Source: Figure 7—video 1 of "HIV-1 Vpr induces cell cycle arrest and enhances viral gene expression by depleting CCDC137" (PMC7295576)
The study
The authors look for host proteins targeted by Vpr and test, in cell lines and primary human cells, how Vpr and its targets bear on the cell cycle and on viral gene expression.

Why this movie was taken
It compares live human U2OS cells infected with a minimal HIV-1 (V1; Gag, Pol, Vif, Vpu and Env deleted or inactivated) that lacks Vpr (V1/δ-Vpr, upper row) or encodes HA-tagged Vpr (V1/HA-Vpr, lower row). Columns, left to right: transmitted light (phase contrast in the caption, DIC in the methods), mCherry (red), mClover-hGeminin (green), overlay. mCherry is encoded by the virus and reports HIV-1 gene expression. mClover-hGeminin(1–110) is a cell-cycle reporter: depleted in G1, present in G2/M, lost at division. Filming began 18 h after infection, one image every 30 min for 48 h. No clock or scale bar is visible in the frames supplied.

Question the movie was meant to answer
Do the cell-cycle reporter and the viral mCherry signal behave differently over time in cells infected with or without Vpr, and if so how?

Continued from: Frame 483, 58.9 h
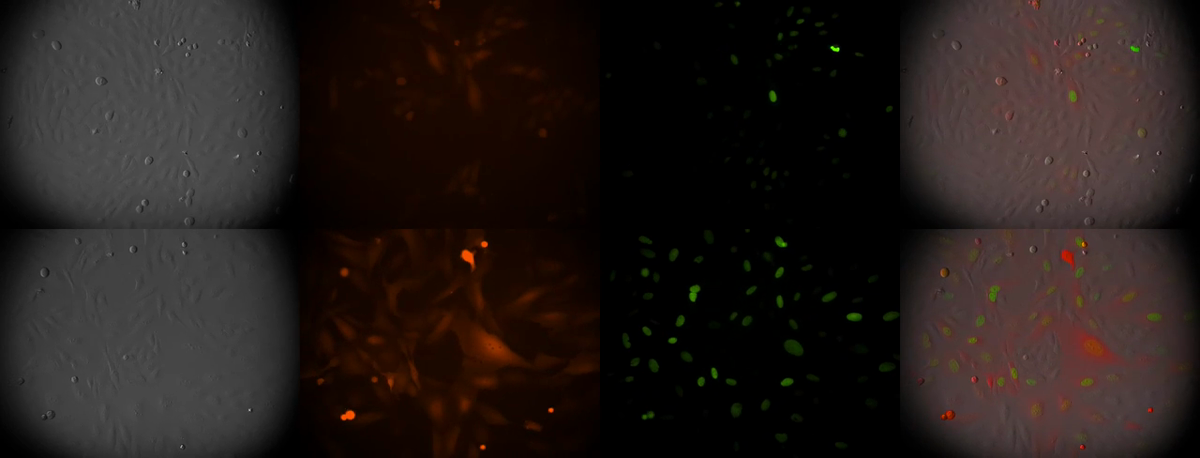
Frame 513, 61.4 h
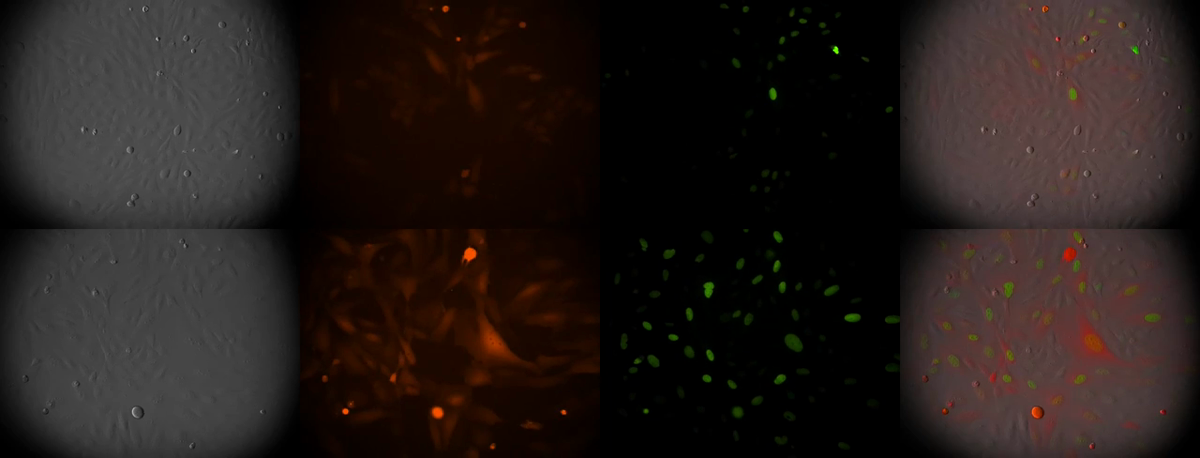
With Vpr, a large virus-expressing cell enters what looks like mitosis, despite a culture mostly holding geminin in spread nuclei. It draws in to a thick spindle at 60.1 h and is a smooth mCherry-bright ball by 60.6 h. Dim, diffuse geminin over the ball at 61.4 h fits release from the nucleus after envelope breakdown. It has not divided in about an hour, so delayed mitosis or death remains possible. The large spread cell's geminin keeps rising.

The virus-expressing cell round since 54.4 h finally changes state: it turns irregular at 60 h, becomes a geminin-free cluster of several bodies at 60.5 h, and mCherry spreads flat there by 61 h. Loss of geminin with re-spreading fits mitotic exit after about 5.5 h, probably with abnormal division. Other virus-expressing cells are probably dying: the touching mCherry balls are reduced to one small ball with ragged remains by 59.3 h, and a ragged geminin-positive ball appears beside the exiting cell at 60.1 h and is gone soon after 61 h. The older bright cell retracts into a ball by 61.0 h.

Without Vpr, many of the cells rounded at 58.9 h are gone by 59.7 h, suggesting re-spreading, and others round later. Viral expression stays weak. One compact, multi-lobed nucleus keeps bright geminin, as it has since before 41 h, so prolonged geminin alone does not prove Vpr arrest.

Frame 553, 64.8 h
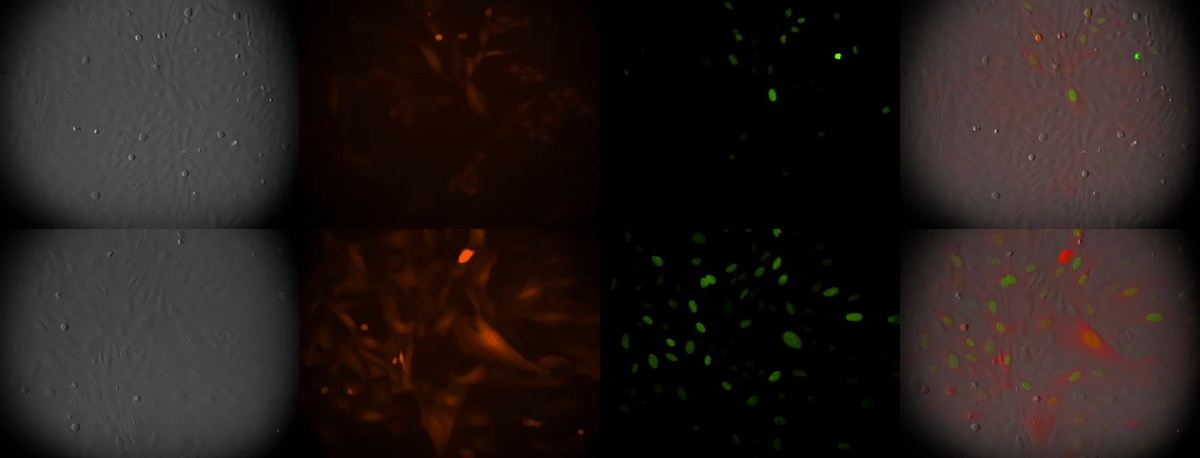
A virus-expressing cell with Vpr now leaves mitosis late. The large mCherry ball stays round until about 63.1 h, some 2.5 h after rounding. It turns irregular at 63.7 h as its diffuse geminin disappears, then a broad mCherry-positive cell spreads there by 64.8 h. Loss of geminin during re-spreading fits APC/C-driven mitotic exit rather than death. I cannot resolve two daughters, so cytokinesis may have failed. Elsewhere geminin persists in many spread nuclei, and the large cell's is back to its starting brightness in a nucleus over twice its starting area. The small geminin-positive ball disappears by 63.7 h, probably detached.

Without Vpr, a local group of weakly mCherry-positive cells divides almost together. Their faint geminin fades from 62.0 h as small rounded bodies cluster there, and spread cells replace them by 63.7 h. They are the daughters of the 44–46 h divisions whose geminin re-emerged around 51–53 h, so virus-expressing cells without Vpr complete a whole cycle in about 17 h, S–G2–M taking roughly 10 h. The compact geminin-bright cell, with multi-lobed nuclear geminin, finally rounds at 64.8 h, so late mitotic entry is possible, though death is not excluded.

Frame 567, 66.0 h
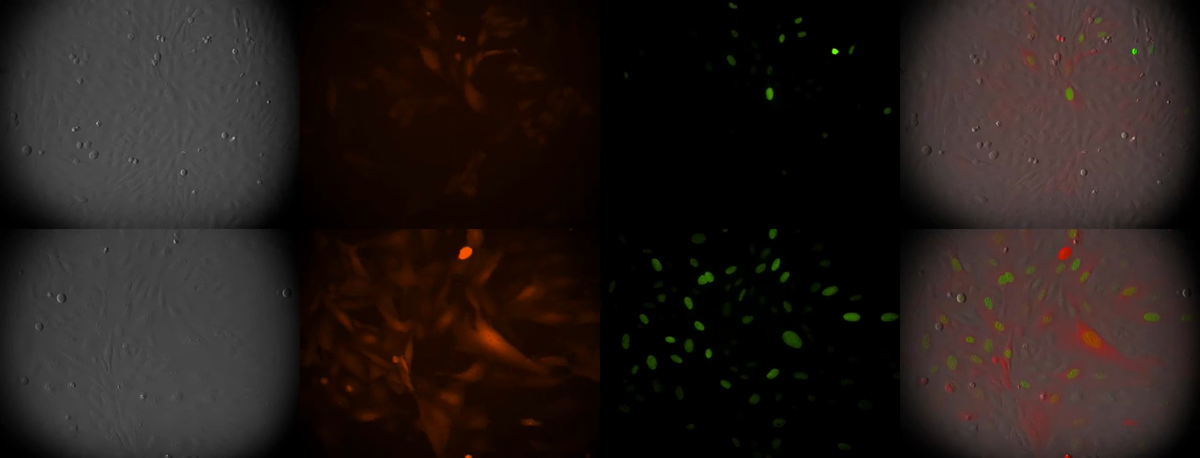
By the end of filming the two cultures remain in different cell-cycle states. With Vpr, geminin persists in many spread nuclei. The large mCherry-positive cell has gone 48 h without rounding, although cells with comparably large nuclei divided without Vpr, so its mitotic block is the movie's clearest. It is not simply parked in G2, however: its geminin fell to a quarter near 46–50 h and then fully recovered. The brightest virus-expressing cell draws its angular outline into a smooth oval by 65.8 h. No clear geminin lies over it, so mitotic entry or death is unresolved. A small mCherry ball vanishes by 65.4 h, probably detached, while the bright spindle beside an older ball thins and dims.

Without Vpr, a rounded cell without clear mCherry gives way to a cluster by 65.4 h, probably another division. A virus-expressing ball disappears by 65.8 h, having re-spread or detached. The compact geminin-bright cell is still undivided, and the spread virus-expressing cell has held geminin for about 24 h, so a few cells stall without Vpr too.

mCherry averages almost three times higher with Vpr. Longer accumulation in non-dividing cells could contribute, as could higher viral expression; unequal infection dose is not excluded.

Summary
After HIV-1 integrates, host transcription of the provirus produces mCherry and, in one culture, Vpr. Geminin accumulates through S–G2 until APC/C destroys it at mitotic exit. At 18 h both cultures are asynchronous, without detectable mCherry. Viral expression appears from about 19–20 h, more strongly with Vpr, and the gap widens to almost threefold by 66 h.

Without Vpr, cells crowd the field as they keep rounding, losing geminin and producing pairs or clusters. Virus-expressing cells divide repeatedly; one local lineage divides at 44–46 h and again at 62–63 h, a cycle of about 17 h. Geminin-positive nuclei fall from about 28 at 36 h to 14 at 42 h and 7 at 48–50 h. A few cells hold geminin for 20 h or more.

With Vpr, geminin-positive spread nuclei accumulate to over 40. One large virus-expressing cell goes 48 h without mitosis, but its geminin falls to a quarter near 46–50 h and then recovers. Arrest is incomplete: virus-expressing cells divide at about 29, 41.5, 47.5, 54 and 55.5 h, and two leave mitosis late, after about 5.5 and 2.5 h round. Others collapse and disappear, probably dying.

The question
Yes, both signals differ. Without Vpr, geminin mostly rises and falls with division and mCherry stays weak; with Vpr, geminin persists in many non-dividing cells and mCherry becomes much stronger. The 18.0 h frame shows broadly similar starting states; 43.4, 58.9 and 66.0 h show the divergence.

The movie answers the descriptive question clearly, but the mechanism only partly. Geminin alone cannot separate S from G2, and long-lasting geminin also occurs in a few cells without Vpr; the population difference is the stronger evidence. Stronger mCherry fits Vpr raising viral expression, but accumulation without division, unequal infection dose and the single field per condition remain alternatives. Expression also differs early, before the geminin patterns clearly separate, and the two brightest cells with Vpr lack clear geminin, so high expression does not require G2 in every cell.

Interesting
1. The large non-dividing cell with Vpr loses three quarters of its geminin and rebuilds it without rounding, while its nuclear area grows about 2.3-fold. The dip is fairly certain, because neighbouring nuclei stay bright. Endoreplication is a guess: etoposide-treated NMuMG cells lost geminin without mitosis and became tetraploid [PMC3277280], and some Vpr-expressing HeLa cells switched from the geminin to the G1 signal without dividing [PMC3899331]. Its nucleus was already unusually large at 18 h, so it may be a special case. A Cdt1 reporter, live DNA staining and EdU labelling would test it.

2. One virus-expressing cell with Vpr spills geminin through the whole cell at 35–36.5 h without rounding and confines it to the nucleus again by 37–37.5 h. The total is at first unchanged, so the reporter moved before any was lost. Transient nuclear-envelope ruptures have been reported with Vpr but were still unconfirmed in 2007 [PMC2211753]. Confidence is moderate for one cell; a focus change or failed mitosis could mimic it. A nuclear-localised marker with a lamin or BAF reporter would decide.

3. Vpr-culture cells meet different fates: long interphase, ordinary division, late mitotic exit or death. Prolonged mitotic rounding and abnormal division after G2 arrest are known in Vpr-expressing HeLa cells [PMC3899331]. Variation is certain, its cause unknown. From 42 h about four in five geminin-positive nuclei lie in mCherry-positive cells, so expression and arrest usually coincide, yet two sisters born at 23 h become the brightest without clear geminin. Vpr dose or cycle stage at onset could decide. Tracking single cells with tagged Vpr and histone, plus a caspase reporter, would test this.

